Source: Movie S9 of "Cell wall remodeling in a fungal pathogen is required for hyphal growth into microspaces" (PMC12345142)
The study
The authors place microconidia (spores) of wild-type and gene-deletion strains in a PDMS microfluidic device, where they are trapped in front of very narrow channels, and film the hyphae that grow from them. Channels measure about 1.4 µm wide; wild-type hyphae average about 4.3 µm.

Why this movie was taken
It shows the mpk1Δ mutant, which lacks the MAP kinase Mpk1 of the cell wall integrity pathway; a companion movie shows the wild type. Imaging is label-free, in potato dextrose broth without medium flow, at 30°C. The same field, with three channels, appears twice: holographic microscopy above (apparently; brighter means higher refractive index) and DIC below. The wider spaces on either side are joined by the narrow channels; the spores start at the left. Images were taken every 80 min; the printed clock (h:min) runs from 00:00 to 08:00. The scale bar is probably 20 µm, as in the matching figure.

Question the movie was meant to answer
How do hyphae of this mutant grow and look, outside and inside, at the narrow channels over time?

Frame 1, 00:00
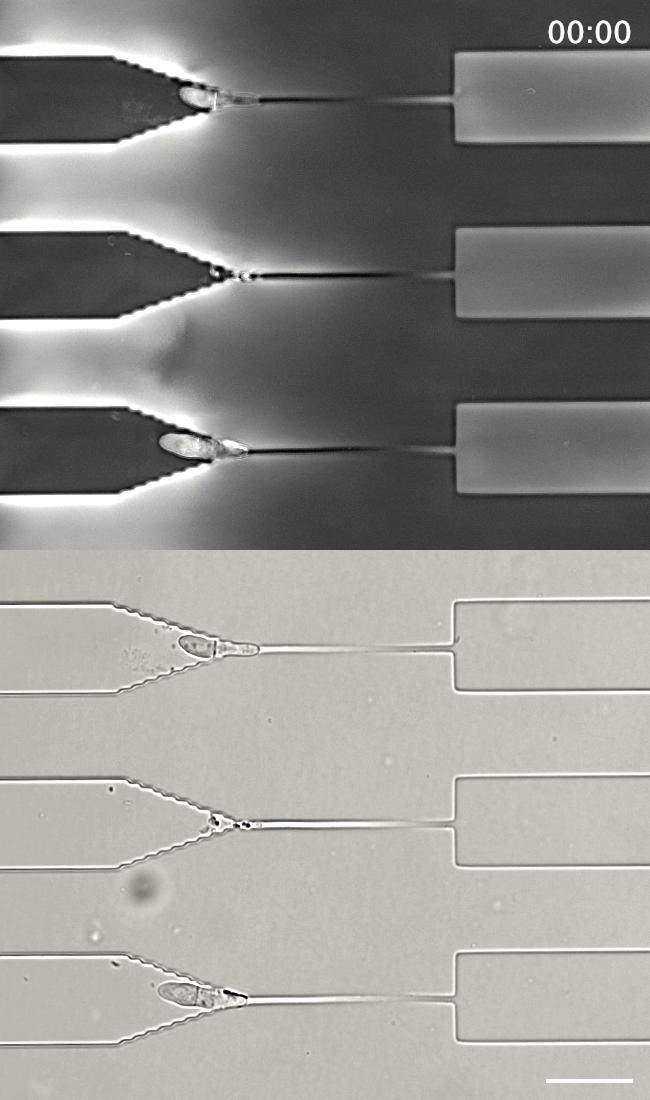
*Fusarium oxysporum* grows as hyphae, walled tubes that extend only at their tips. In filamentous fungi generally, vesicles bring membrane and wall-building enzymes to the apex, turgor stretches the soft new wall, and chitin and glucan crosslinking stiffens it behind the tip. Wall stress normally signals through surface sensors, Rho1 and protein kinase C to a MAP kinase cascade ending in Mpk1, which promotes wall repair and reinforcement. These cells lack Mpk1, and a channel of about 1.4 µm forces a hypha to a third of its usual width. The test is whether the mutant tip can keep its polarity, wall and cytoplasm intact while squeezed, and recover its shape on release.

Germination is probably already under way. In the upper and lower funnels a plump spore is wedged at the constriction, its contents granular and of higher refractive index than the medium, as expected of intact cytoplasm. A septum divides each from a narrower compartment ahead; the upper one is about 10 µm long and 3 µm wide, tapers to a rounded end and already reaches a few micrometres into the channel. Each is probably a short germ tube, though a two-celled or second, squeezed spore is possible. The middle entrance holds only small fragments, with no clear intact spore. No longer hypha runs along the channels or into the far chambers; the shading along the channels is optical.

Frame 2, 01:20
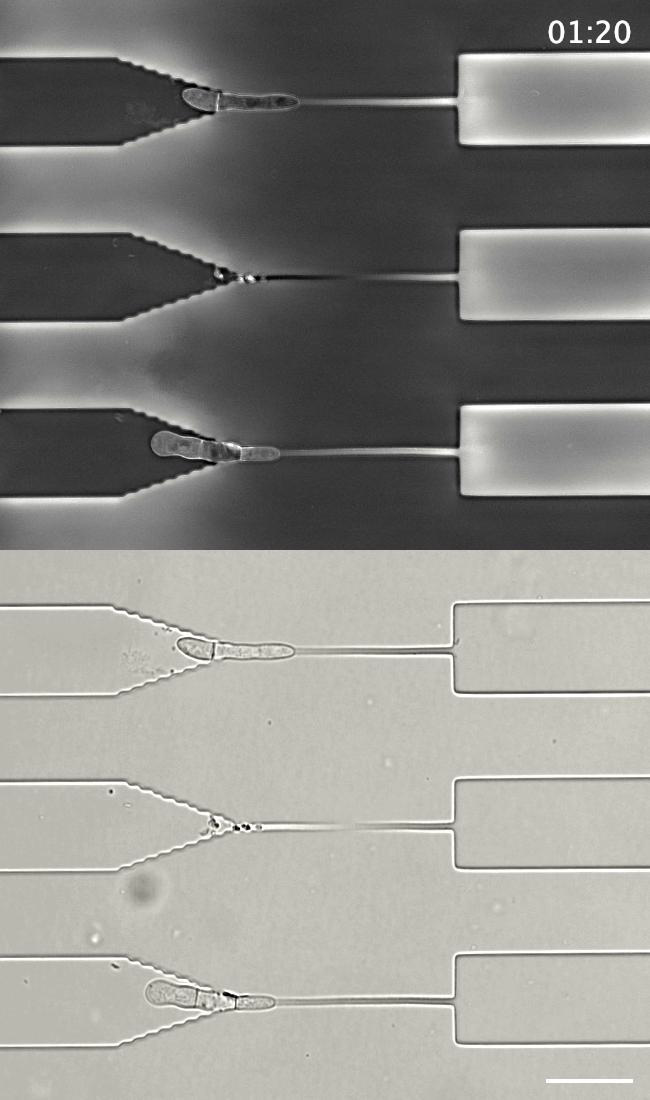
The mutant spores have germinated and their tips are advancing, so losing Mpk1 does not block germination or the start of polarised growth here. The upper and lower tips have moved roughly 8 and 6 µm into the channels, only about 5–6 µm per hour, assuming a 20 µm scale bar. The narrower compartments seen earlier therefore behave as germ tubes.

Inside the channels, the tubes have not thinned to the opening: each stays about 3–4 µm wide behind a blunt tip, while the channel ahead remains narrow. Turgor is probably pushing the elastic PDMS apart, loading the young wall while the PDMS resists extension.

The lower cell has also expanded backward into a rounded, waisted end, perhaps isotropic swelling or a second growth site where there is room. Transverse septa are clear in both cells, and their outlines and granular cytoplasm look intact; their dimmer holographic signal accompanies a background shift. The middle entrance still shows no growth.

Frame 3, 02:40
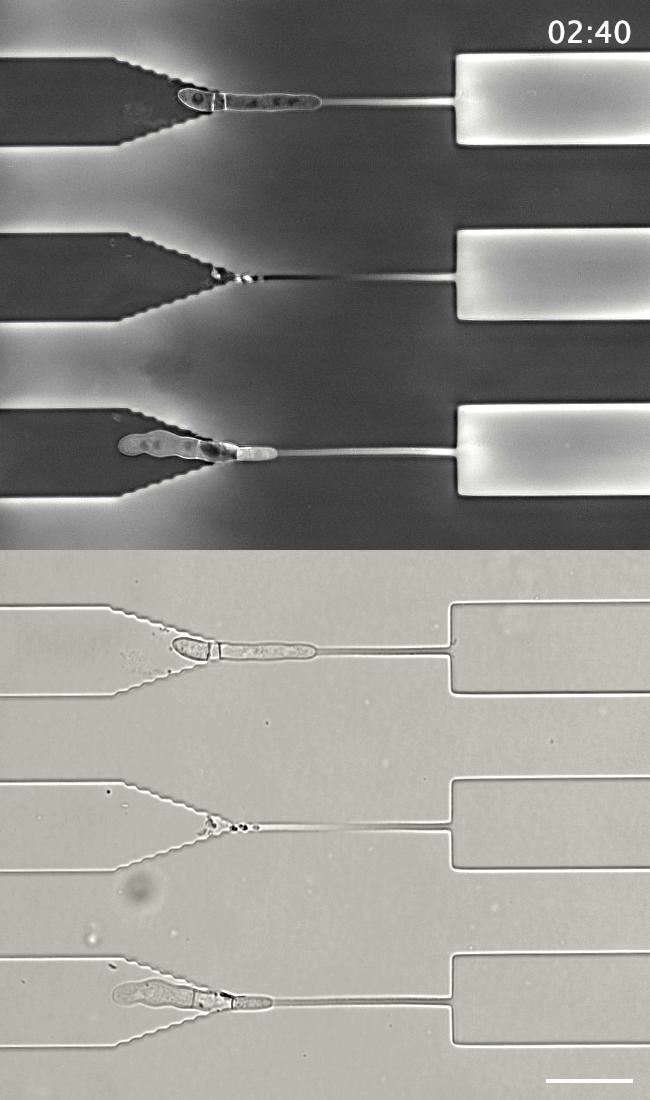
The two mutant cells now behave differently: one keeps pushing through the confinement, while the other has stalled in its channel and grows from its opposite end. The upper tip gains about 6 µm, slightly slower than before, at close to its earlier width. A second transverse line beside its first septum suggests a new septum. Dark, low-index bodies in the cytoplasm are probably vacuoles.

The lower confined tip barely advances, but the cell's rear extends about 7 µm into the open funnel. This favours a second growth site over uniform swelling, although its broad, wavy outline suggests poorly controlled width. Growth probably continues where resistance is lower.

The stalled tip compartment has become brighter than its neighbours, suggesting denser contents, perhaps through water loss or cytoplasmic damage. The compartment behind it contains a large dark area, consistent with vacuolation or cytoplasmic loss. The septum could isolate the two, but no rupture is visible. The middle entrance remains inactive.

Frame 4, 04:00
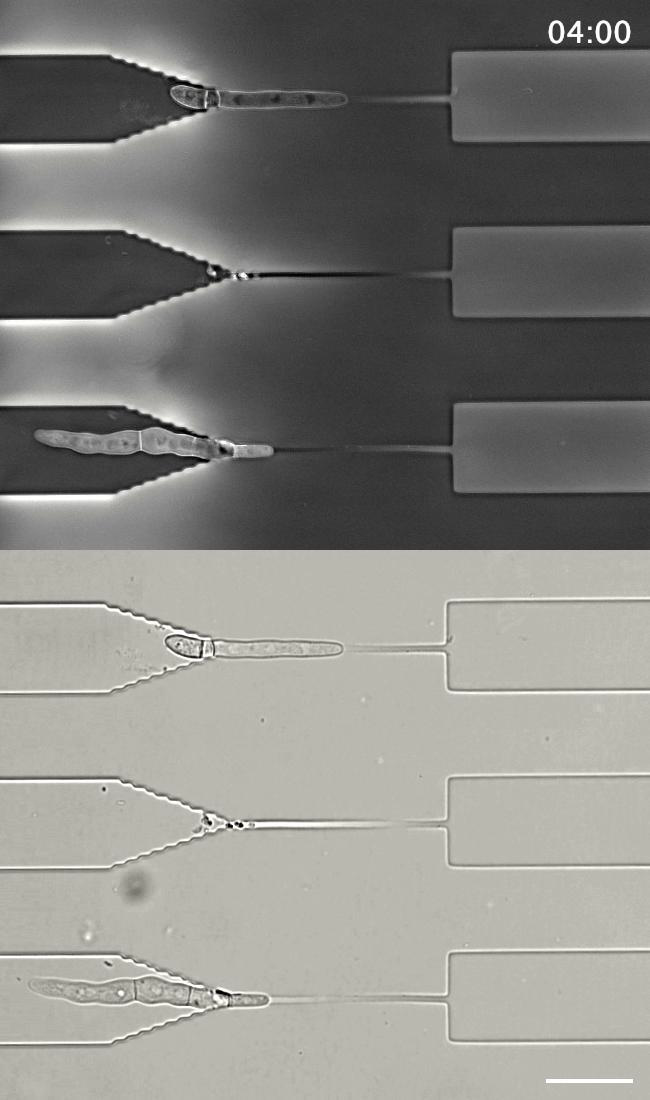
The lower cell has shifted its growth to the free end: the hypha in the open funnel lengthens by about 18 µm, more than twice its previous advance, while its confined tip stays put. A new septum now crosses this hypha, and its tapered leading end supports polarised growth at a second site rather than simple swelling. Its width still undulates and reaches about 5–6 µm, so the mutant can extend quickly without confinement but seems to control its diameter poorly, perhaps because wall yielding is uneven.

The stalled tip compartment remains dense but outwardly intact. Behind it, the large low-index area has shrunk to small patches near the constriction, so vacuole rearrangement now seems likelier than lasting cytoplasmic loss.

The upper tip advances another 7 µm or so, at about 5 µm per hour, still about 3.5 µm wide and with spaced, probable vacuoles. Confinement therefore does not stop every tip. Neither hypha has reached a far chamber, whose dimming is a background shift.

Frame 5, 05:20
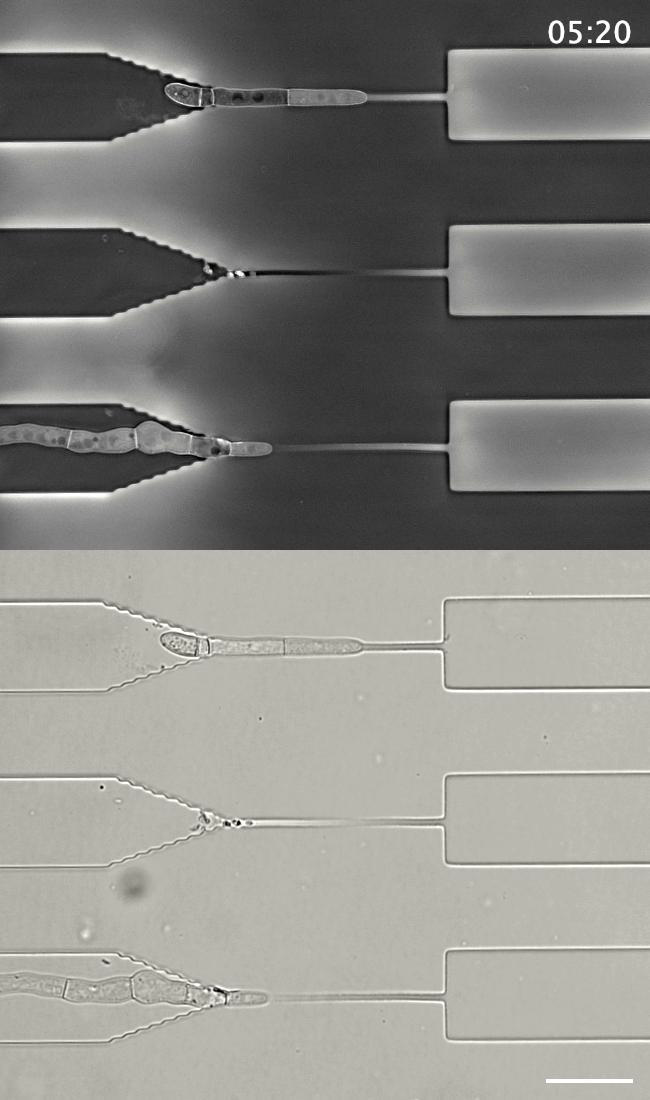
The upper hypha keeps its polarity under confinement and is now dividing its cytoplasm. Its tip advances about 5 µm (roughly 4 µm per hour) at nearly constant width, and a new septum sets off an apical compartment about 18 µm long. The contents ahead of the septum now look different: brighter in holography and darker in DIC, with small probable vacuoles, against dimmer contents with larger round vacuoles behind. This fits normal maturation, with dense cytoplasm kept near the growing tip and vacuoles filling the rear. The medium-filled channel ahead is just as bright, so brightness alone is not a measure of refractive index; the sharp step at the septum is what shows that the two compartments differ.

The lower cell still invests in its unconfined end, which has grown at least 5.5 µm and left the field, and another septum has formed. Between an older septum and the constriction, an established segment has bulged to about 7 µm, wider than before. Turgor is probably stretching lateral wall that should have stiffened, plausibly because wall reinforcement is weak without Mpk1. The confined tip remains stalled but stands out less in brightness, which weakens the idea of progressive condensation. No rupture is visible.

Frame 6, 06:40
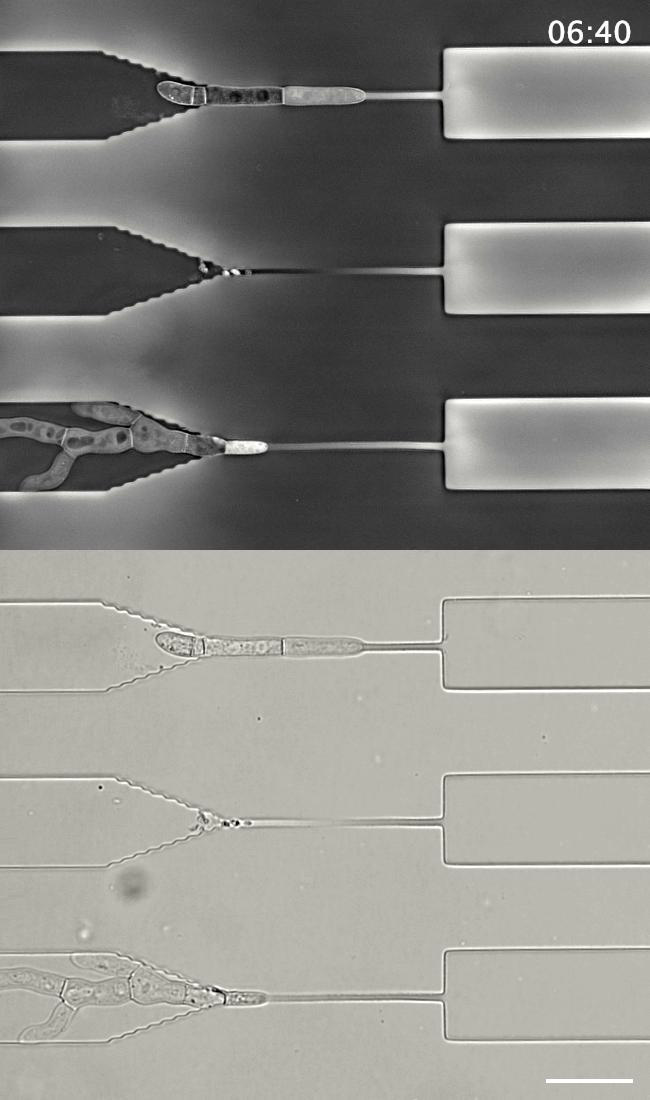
The mutant has now stopped advancing in both occupied channels, while its growth in open space multiplies. The upper tip gains only about 0.5 µm after progress at 4–6 µm per hour, yet the hypha has not deflated: the apical compartment is slightly wider than before (about 4.1 against 3.9 µm), and the compartment behind lengthens by about 1 µm, backing its spore out of the constriction. Turgor therefore probably persists, and the failure lies in the tip, where wall delivery or softening may no longer overcome channel resistance. The apical contents brighten further without the compartment shrinking, which argues against simple water loss; material may still be arriving. The compartment behind stays strongly vacuolated.

The lower cell has put out two branches beside septa, each about 15 µm long, directed away from the channel and already walled off at its base, so it can establish new polarity sites quickly. One arises at the bulge's shoulder, so the swelling I blamed on yielding wall may partly have been early branch formation. Larger vacuoles now fill the older hypha.

The lower confined compartment is again strikingly bright, and in DIC its contents have turned coarsely granular. This revives the idea of condensation or degeneration behind a septum. Death is not shown.

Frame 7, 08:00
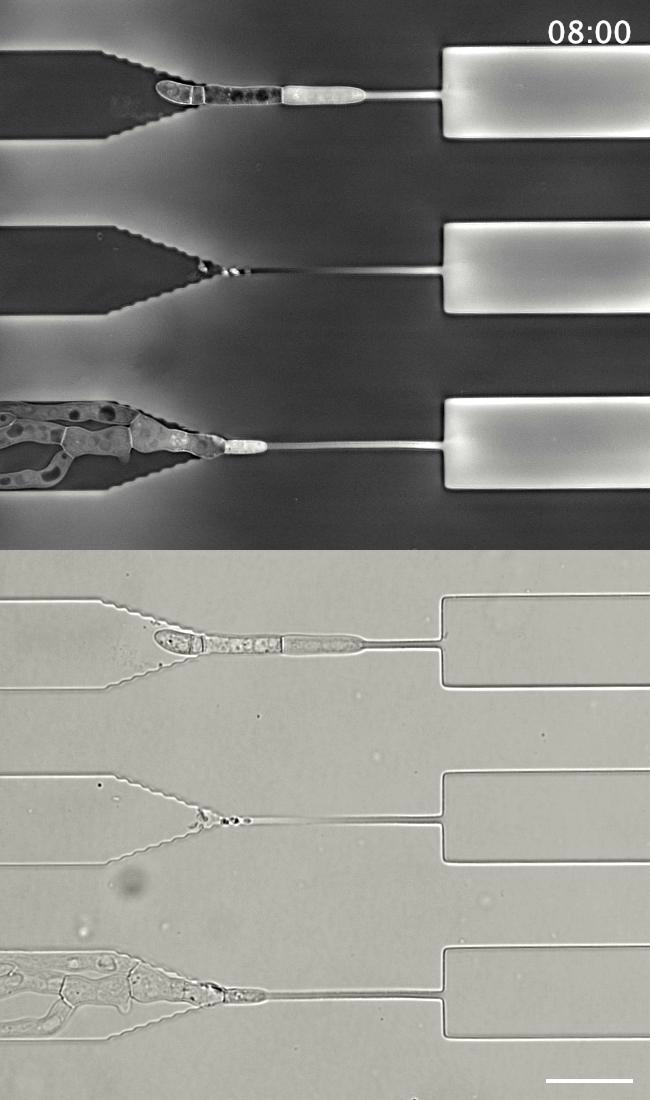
The mutant now grows only where it is unconfined. The upper tip has not measurably advanced, so its earlier slowing was a stall rather than a pause. Its apical compartment brightens further while the compartment behind, crowded with vacuoles, does not, and it keeps its full width; rounder, patchy bodies now show inside. With its outline smooth and no leakage visible, extension seems to have failed without the wall bursting or the tube collapsing, so misdirected wall delivery or cytoplasmic decline fit better than loss of pressure.

The lower confined compartment is also stalled and remains bright and granular for a second time point, which makes a brief focus effect less likely, though death is still unproven.

In the open funnel, both branches of the lower cell have left the field, one gaining at least 16 µm (12 µm per hour or more), with large vacuoles filling behind the tips. A third branch, probably, has emerged from the older hypha at the field's edge with a septum at its base, and a small pointed outgrowth beside another septum is probably a fourth starting. The mutant's growth machinery therefore still works; its deficit here appears under confinement. In the companion movie made the same way, wild-type hyphae have passed through both channels by 05:20, so the stall is not simply what this device does to any hypha.

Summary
*Fusarium oxysporum* hyphae extend at their tips, where turgor stretches new wall that then stiffens; Mpk1 normally helps reinforce walls under stress. Two trapped mpk1Δ spores grew, while the middle entrance, which held only fragments, stayed inactive. Germination had probably begun at 00:00; by 01:20 both tips were well inside their channels as tubes about 3–4 µm wide, probably by pushing the PDMS apart.

The upper tip advanced at about 4–6 µm per hour until 05:20, when a septum set off its apical compartment. It nearly stopped by 06:40 and had not moved by 08:00, about 18 µm short of the far chamber. Its tube stayed inflated, and its spore was backed out of the constriction by about 3 µm over the movie. The lower confined tip had stopped by 02:40. That cell grew instead from its opposite end, which extended about 17 µm between 02:40 and 04:00. It formed septa, bulged, and had two branches beside septa by 06:40; both had left the field by 08:00. Septa and vacuoles thus divided each cell into compartments that behaved differently.

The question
Outside, confined mpk1Δ hyphae are blunt, smooth and fairly even in width, but slow; both stall (lower from 02:40, upper from 06:40) and neither crosses its channel. Unconfined hyphae of the lower cell are wavy, in places bulging to about 7 µm, and branch (06:40–08:00). Inside, septa divide them; stalled tip compartments brighten, with granular (lower, from 06:40) or patchy contents, while older compartments fill with probable vacuoles. No rupture is visible.

The companion wild type, imaged the same way, crosses both its channels by 05:20; one tip that can be followed moves at about 10–14 µm per hour. In other work wild-type *F. oxysporum* passes 1 µm channels at about 83 µm per hour under medium flow (PMC8092280). Slow growth and stalling here therefore probably reflect the mutation, but stalling is not inevitable: in another movie of this mutant some hyphae cross, and one bursts soon after leaving the channel. With two cells and no organelle or viability markers, the cause of the stall stays open.

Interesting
1. Both stalled apical compartments brightened behind a septum. In the upper cell this rises from 04:00 to 08:00 while the compartment behind stays constant, and DIC agrees that the two differ. A gain in refractive index is likely but not certain, because the medium-filled channel also looks bright. The tube did not shrink, so continued import or degeneration fits better than water loss. Calibrated phase imaging with viability and turgor reporters would test it.

2. The lower cell's free end grew as its confined tip stalled (01:20–04:00). Blocked tips may release growth machinery to new sites, but bipolar germination could be coincidental; the upper cell stalled without visible regrowth by 08:00. The sequence is clear, the link a guess. In *Neurospora crassa*, tips that stop in such channels lose the apical cluster of a chitin synthase (PMC8092280). Label vesicles or polarity proteins, and compare many spores in channels of different widths.

3. Branches arose beside septa, one on the shoulder of a bulge, and were walled off at their bases. Septation might mark branch sites, or weak wall might yield there. Position is well supported, mechanism uncertain. Image septal and chitin synthase markers in mutant and wild type, with and without osmotic support.

